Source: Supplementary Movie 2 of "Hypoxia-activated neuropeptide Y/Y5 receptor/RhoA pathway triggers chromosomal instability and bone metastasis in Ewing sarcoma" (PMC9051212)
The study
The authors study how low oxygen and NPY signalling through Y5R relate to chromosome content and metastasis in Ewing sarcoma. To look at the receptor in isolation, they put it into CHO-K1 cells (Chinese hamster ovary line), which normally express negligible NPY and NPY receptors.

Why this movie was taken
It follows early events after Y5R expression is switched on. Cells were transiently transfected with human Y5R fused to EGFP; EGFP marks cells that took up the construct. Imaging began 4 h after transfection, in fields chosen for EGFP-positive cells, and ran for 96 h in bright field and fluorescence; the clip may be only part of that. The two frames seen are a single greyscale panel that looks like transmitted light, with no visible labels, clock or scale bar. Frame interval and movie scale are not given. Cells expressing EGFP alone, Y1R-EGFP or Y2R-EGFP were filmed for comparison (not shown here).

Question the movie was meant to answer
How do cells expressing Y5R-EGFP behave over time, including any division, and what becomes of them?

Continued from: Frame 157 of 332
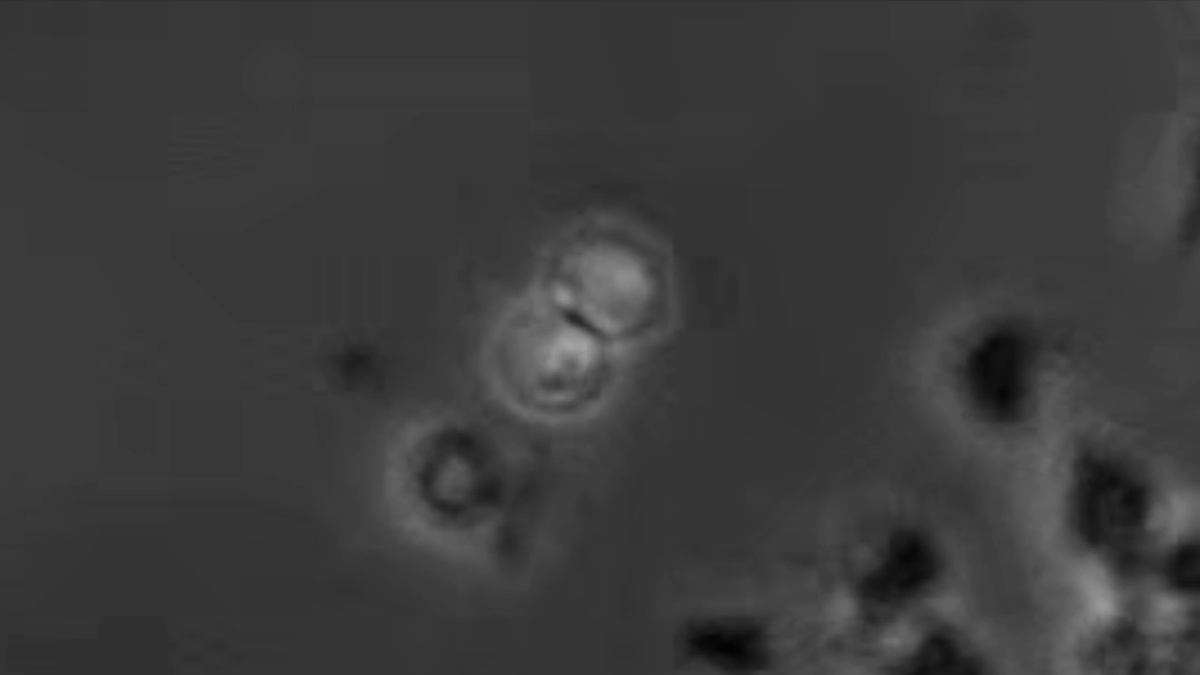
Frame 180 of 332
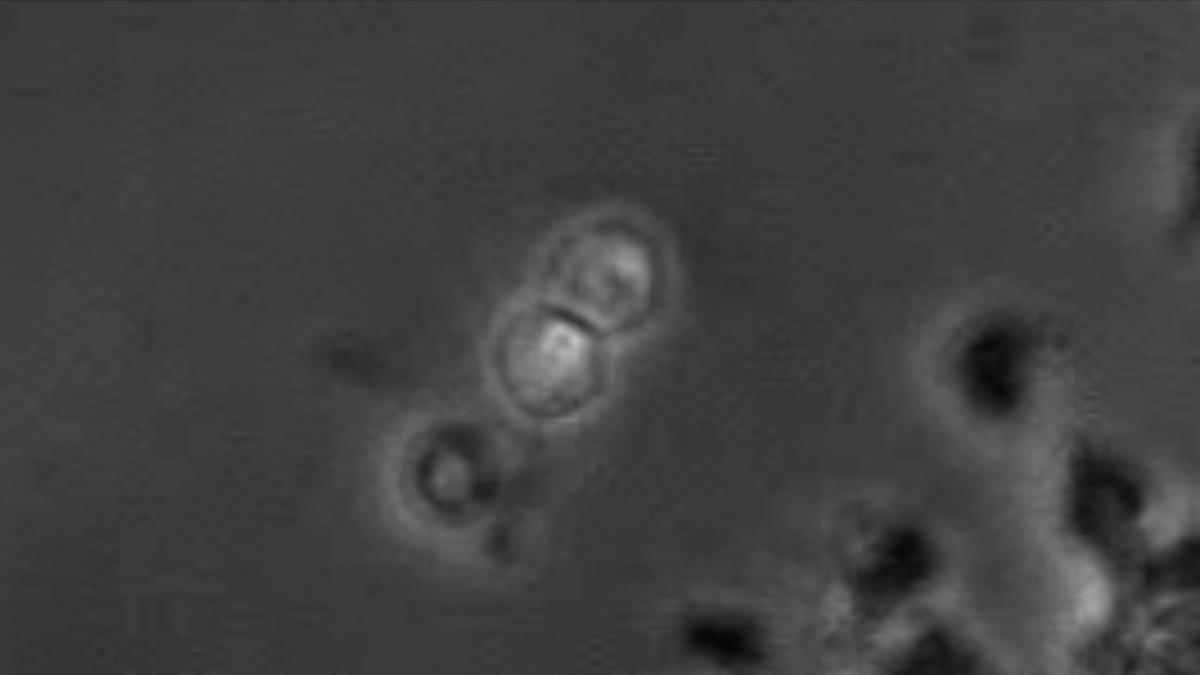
The upper pair now reads as two rounded compartments of similar size, each with its own nearly continuous outline, meeting along a longer, curved dark boundary. The change comes in one step mid-interval and then holds, further favouring two pressed-together cells over one body with a bleb. Cytokinesis may have produced them, since a round body became two-lobed early on. No chromosome separation was seen, a thin bridge could remain hidden at the contact, and two adherent cells tipping into view could give the same sequence. Neither flattens, so they have not returned to the spread form expected of healthy CHO-K1 daughters.

Their contents also rearrange: the nearer cell's bright material gathers against the boundary, while the far cell's smooth interior becomes uneven. The dark spots I noted in the nearer cell do not persist, so they were probably mobile contents or a focus effect.

The lower cell keeps its dark ring and paler centre, and its side strand is reduced mainly to a small dark spot. It shows no further breakup, so its viability remains unresolved.

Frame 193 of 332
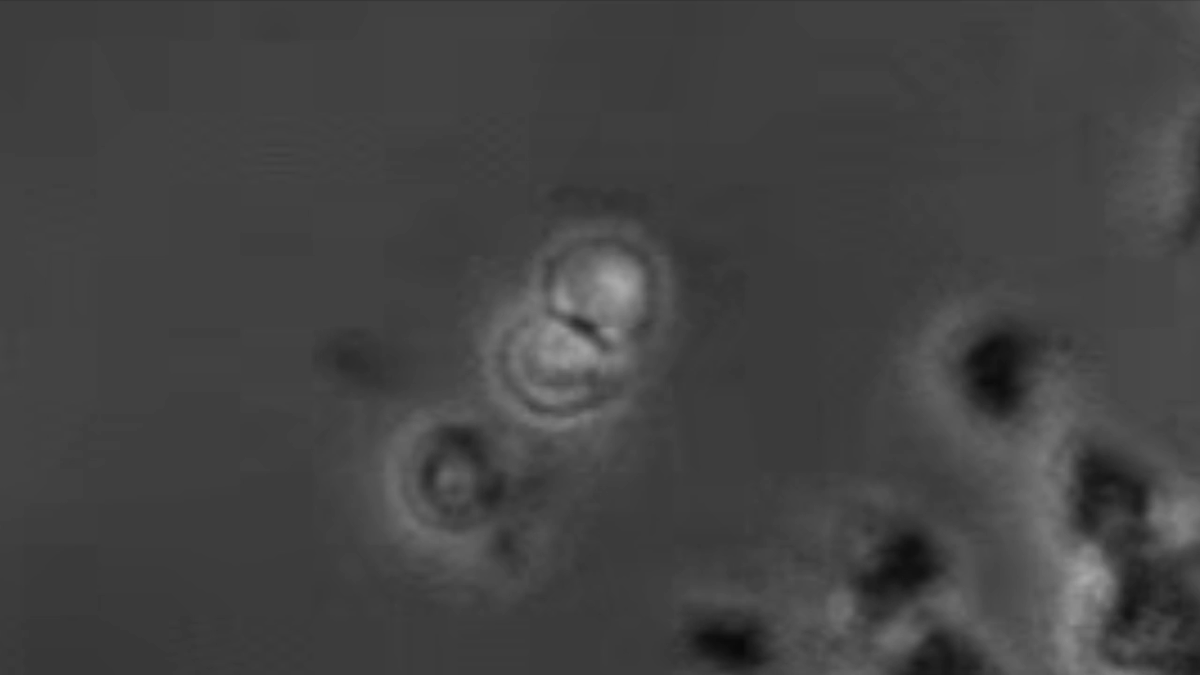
The upper two cells press more closely together instead of parting. They move in two steps, one at the start of the interval and one at its end: the far cell shifts toward its partner, the pair shortens along its axis, and the nearer cell becomes a broader, cap-like body fitted against the far one. This could be cells flattening against each other through adhesion and cortical tension, one sliding partly over the other, or an early return of incompletely divided daughters toward one body. The dark boundary persists, now short and oblique, so they have not visibly merged. However, its ends are harder to trace and the nearer cell's outline is incomplete beside it, so the two complete outlines seen earlier do not establish completed separation. Loss of this boundary, followed by one shared outline, would favour furrow regression.

The lower cell keeps its dark ring, though its pale centre dims slightly. It neither spreads nor fragments, so its viability remains unresolved.

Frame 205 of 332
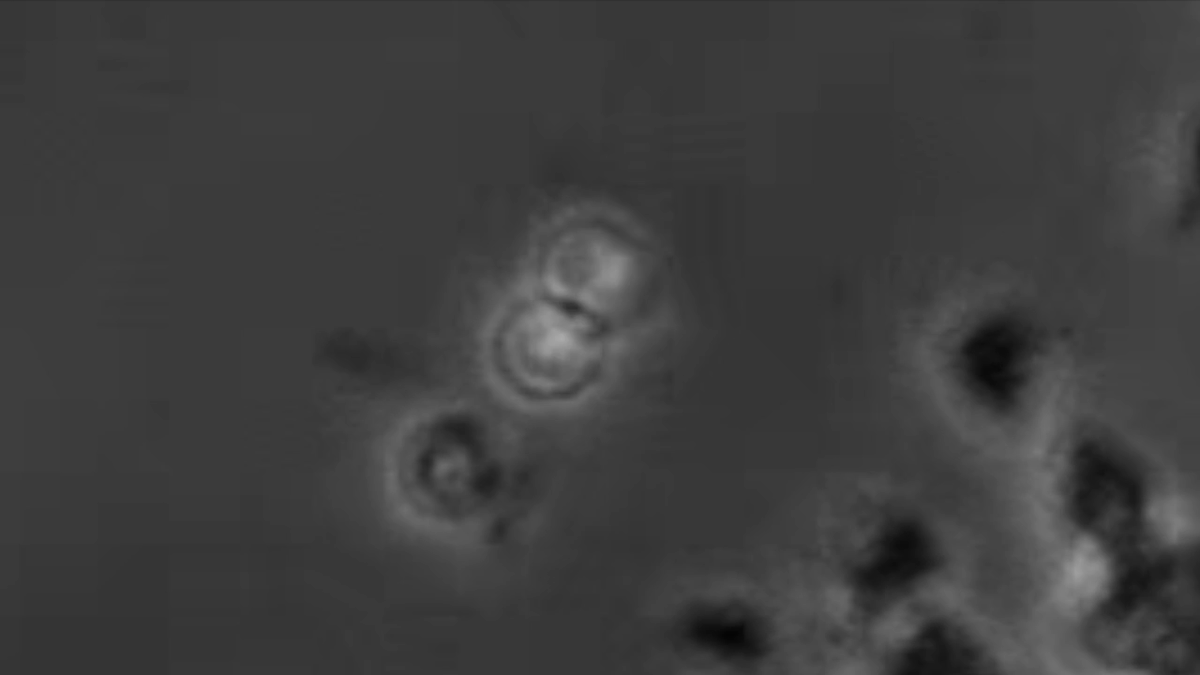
The upper two cells ease back from their tight packing instead of merging. In one step at the end of the interval, the nearer cell gives up its broad, cap-like form for a smaller, nearly circular outline, and the far cell sits slightly farther from it along their shared axis. A dark boundary still separates them, now shorter and less oblique. This reversal weakens furrow regression and makes the earlier compression look like a temporary change in cortical tension, contact or overlap. It doesn't prove abscission, because a thin bridge could still cross the contact.

The far cell's outer edge becomes indistinct, with a faint wisp beside the junction that may be thin cytoplasm or a weak bleb. A round, paler area appears next to its bright contents; it could be a nucleus or a vacuole. Neither cell spreads, so adhesion probably remains poor.

The lower cell keeps its dark ring and pale centre, with only the small spot at its edge more distinct. It shows no progressive breakup, so its viability is still unresolved.

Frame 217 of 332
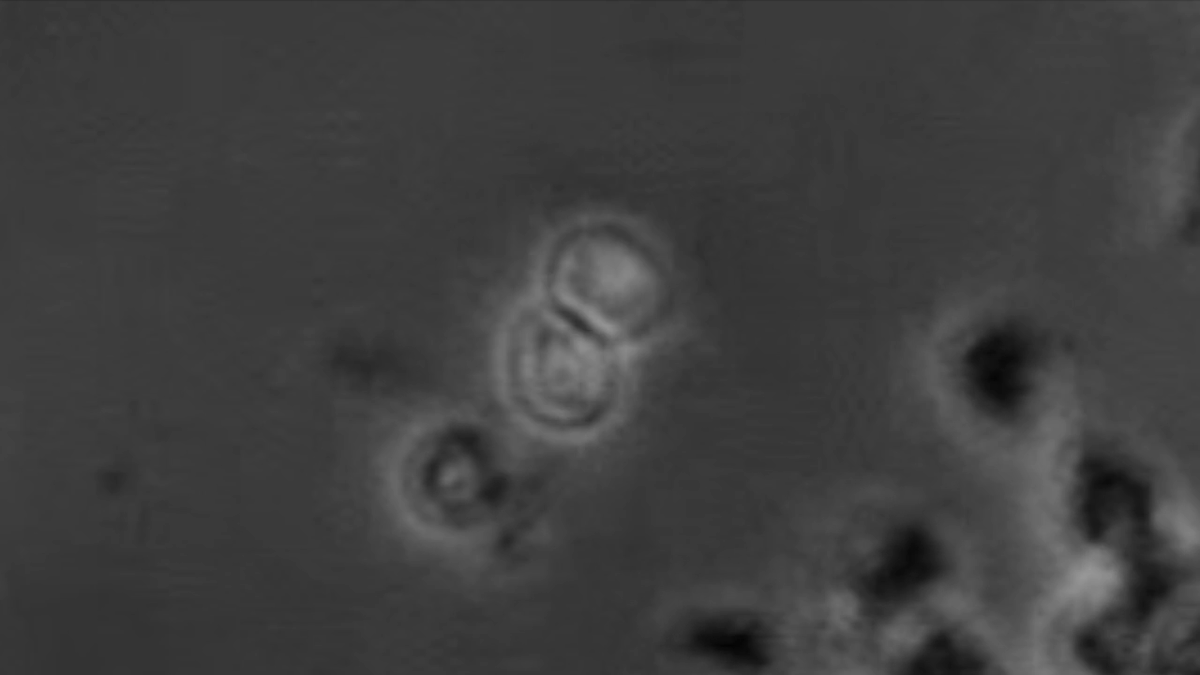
The upper two cells flatten against each other again, now along a nearly straight interface, while each keeps its own outline. In one step at the end of the interval, the short oblique junction lengthens into a dark line with a bright edge, and the nearer cell becomes longer and blunt-ended against its partner. In other cell doublets, a flat contact usually means similar internal pressure on both sides. Here, a continuous boundary favours two bodies with separate cortices and further weakens furrow regression, although a fine bridge could remain hidden.

The far cell regains a distinct rim and a smoother interior, so its indistinct edge was not lasting damage. Its round pale area is no longer distinct, weakening my suggestion that it was a nucleus. The nearer cell's central bright mass spreads into a more granular pattern, probably from reshaping or rotation. The wisp persists at the junction, so a transient bleb is less likely.

The lower cell is essentially unchanged. None of the three cells spreads.

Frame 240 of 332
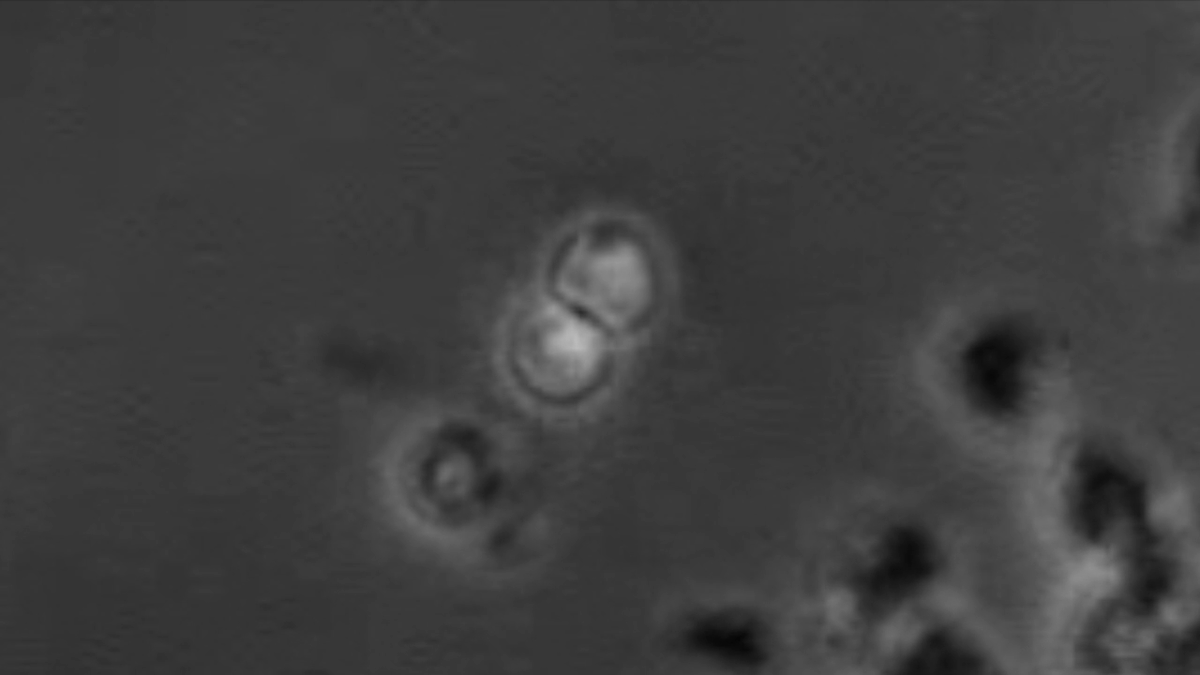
The nearer of the upper two cells rounds up again, giving up its long, blunt form for a smaller, nearly circular outline in one step midway through the interval. The flat contact shortens to a narrow dark line, and both cells stay joined but distinct. This repeats the earlier cycle of flattening and release, so the pair is probably alternating between stronger and weaker cortical tension while poorly attached; rolling or tilting could also shorten the contact. Two cells persist through another cycle, but a fine bridge at the contact still can't be excluded.

The nearer cell's granular contents become a smooth, bright mass against the junction. The far cell's contents pull away from its outer pole, leaving a dark indentation there, perhaps a local cortical contraction or a vacuole. The wisp at the junction largely fades, so it was probably thin cytoplasm or a weak bleb rather than fixed debris.

The lower cell keeps its dark ring and pale centre, neither recovering a spread shape nor breaking up.

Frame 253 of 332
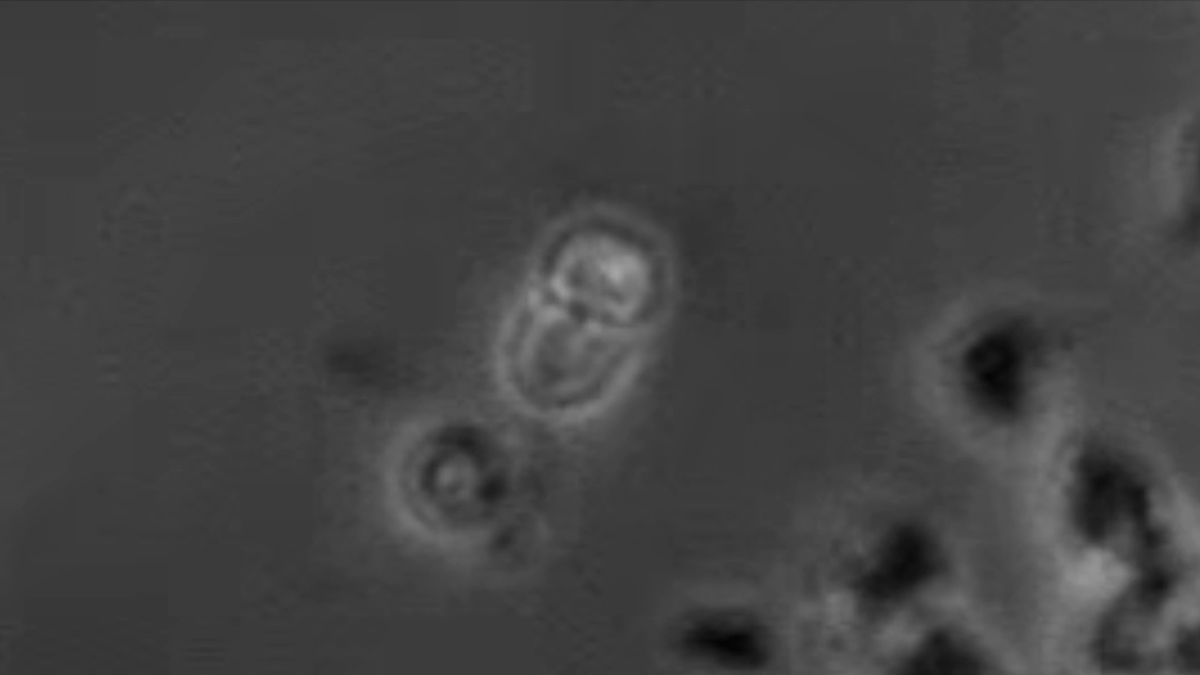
The nearer of the upper two cells now wraps closer to its partner, and the straight boundary that had separated them breaks up. Early in the interval its outline enlarges and its bright mass splits into two patches at the junction. After a pause it lengthens and loses that brightness, probably because it is thinning as its cortex relaxes, though rotation or refocusing could contribute. Its sides now reach the flanks of the far cell, which sits in its open end behind a short, curved, uneven border with a dark spot.

This reopens furrow regression, which I had treated as increasingly unlikely: weakened membrane between incompletely divided daughters could look like this. Overlap, or one cell partly enclosing the other, would also fit, and the far cell still keeps its own bright, rounded interior, so fusion is not shown. Earlier compressions reversed, so persistence matters.

The lower cell is unchanged.

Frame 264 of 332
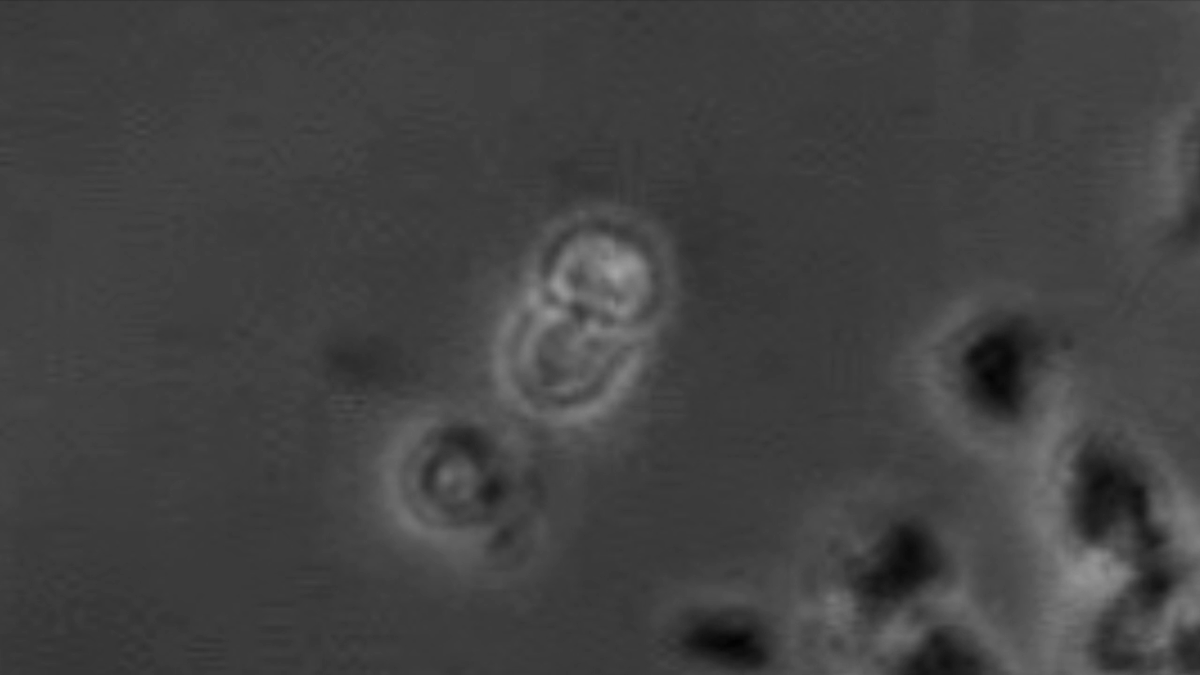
None of the three cells visibly changes over this interval. The nearer of the upper two still cups its partner, with the same short, uneven border and dark spot between them, and the lower cell keeps its dark ring, pale centre and side spot. Even fine internal detail stays in place, so this is probably one recorded time point being held, and it can't count as the persistence that would support furrow regression.

The held view does show that the border is uneven rather than absent, and the far cell's bright contents still end sharply at it. I leaned too far in saying the boundary "breaks up", since a tilted or overlapped contact between two intact cells could look just as patchy. Regression stays possible, and the next real change should help: one shared outline would favour it, while renewed rounding would repeat the earlier reversals.

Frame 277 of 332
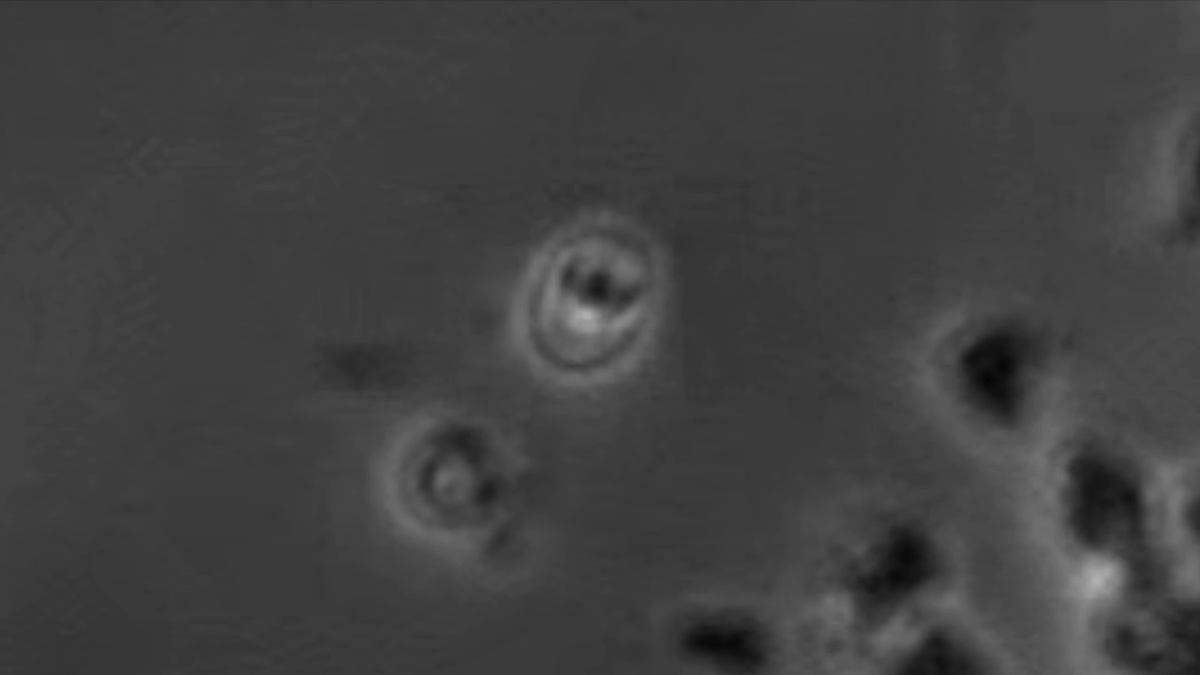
The upper two cells draw together under what looks like one outline, the outcome I said would favour furrow regression. They shorten early along their shared axis, leaving shallow side notches, and after a held pause the notches vanish in one step at the end. A single smooth oval now surrounds dark patches beside a bright mass. However, the internal arrangement carries over: the far cell's dark patch and the bright band at the junction stay recognisable, with a curved edge still between them. The pair tilting until one cell partly overlies the other therefore explains this at least as well as a furrow membrane giving way. True regression would typically leave a binucleate, tetraploid cell. Fusion of separate daughters, or one cell engulfing the other, is also possible.

The dark patches can't be identified as nuclei. Persistence of one outline matters, since earlier compressions reversed, and real mixing should erase the curved edge.

The lower cell is essentially unchanged.

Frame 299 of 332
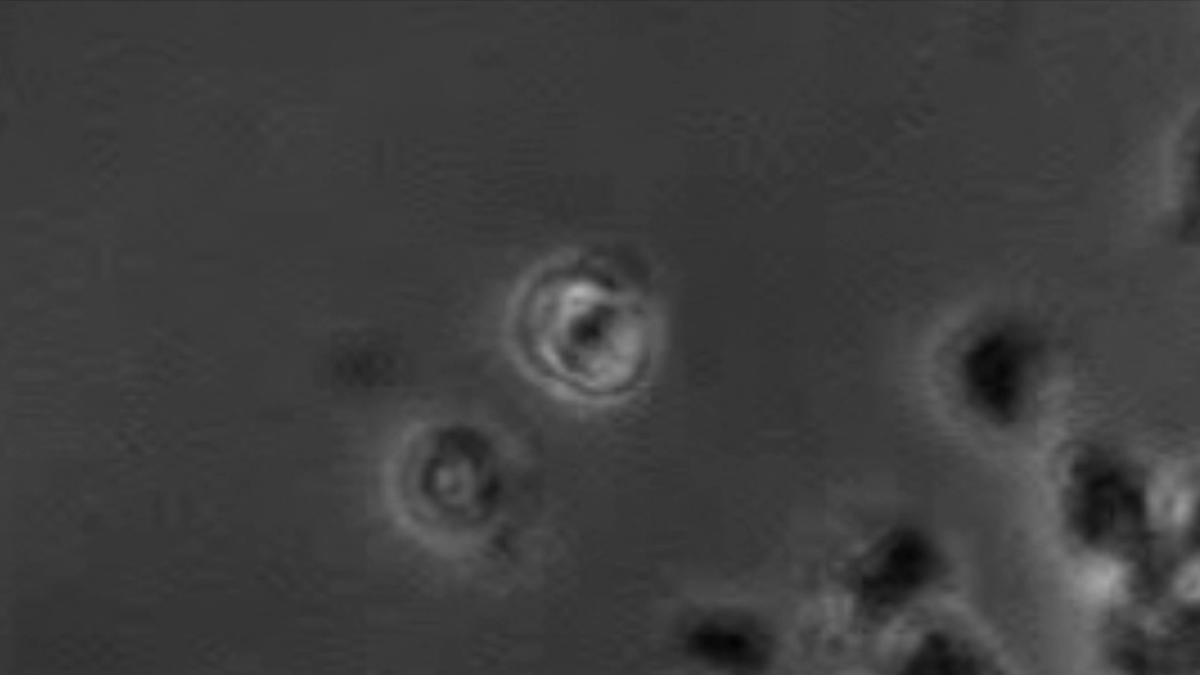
The upper body turns over as a unit rather than simply rounding up. After a held pause, in one step it shifts toward the lower cell and its outline becomes nearly circular, while its dark patch and flanking bright masses reappear rotated by about a quarter-turn. Two cells still joined but weakly attached to the substrate would tumble like this, pushed either by their own cortical movements or by currents in the medium. A single outline therefore tells us little about furrow regression, because a pair seen nearly end-on could look circular. The compartments have not visibly mixed. Fusion or engulfment remains possible, and without visible nuclei a binucleate or tetraploid state cannot be read.

A small dark cap now sits outside the bright rim, on the side away from the lower cell. It could be a bleb, thin cytoplasm or part of the far cell projecting beyond its partner.

The lower cell keeps its dark ring and pale centre, while its side spot fades; it neither spreads nor divides.

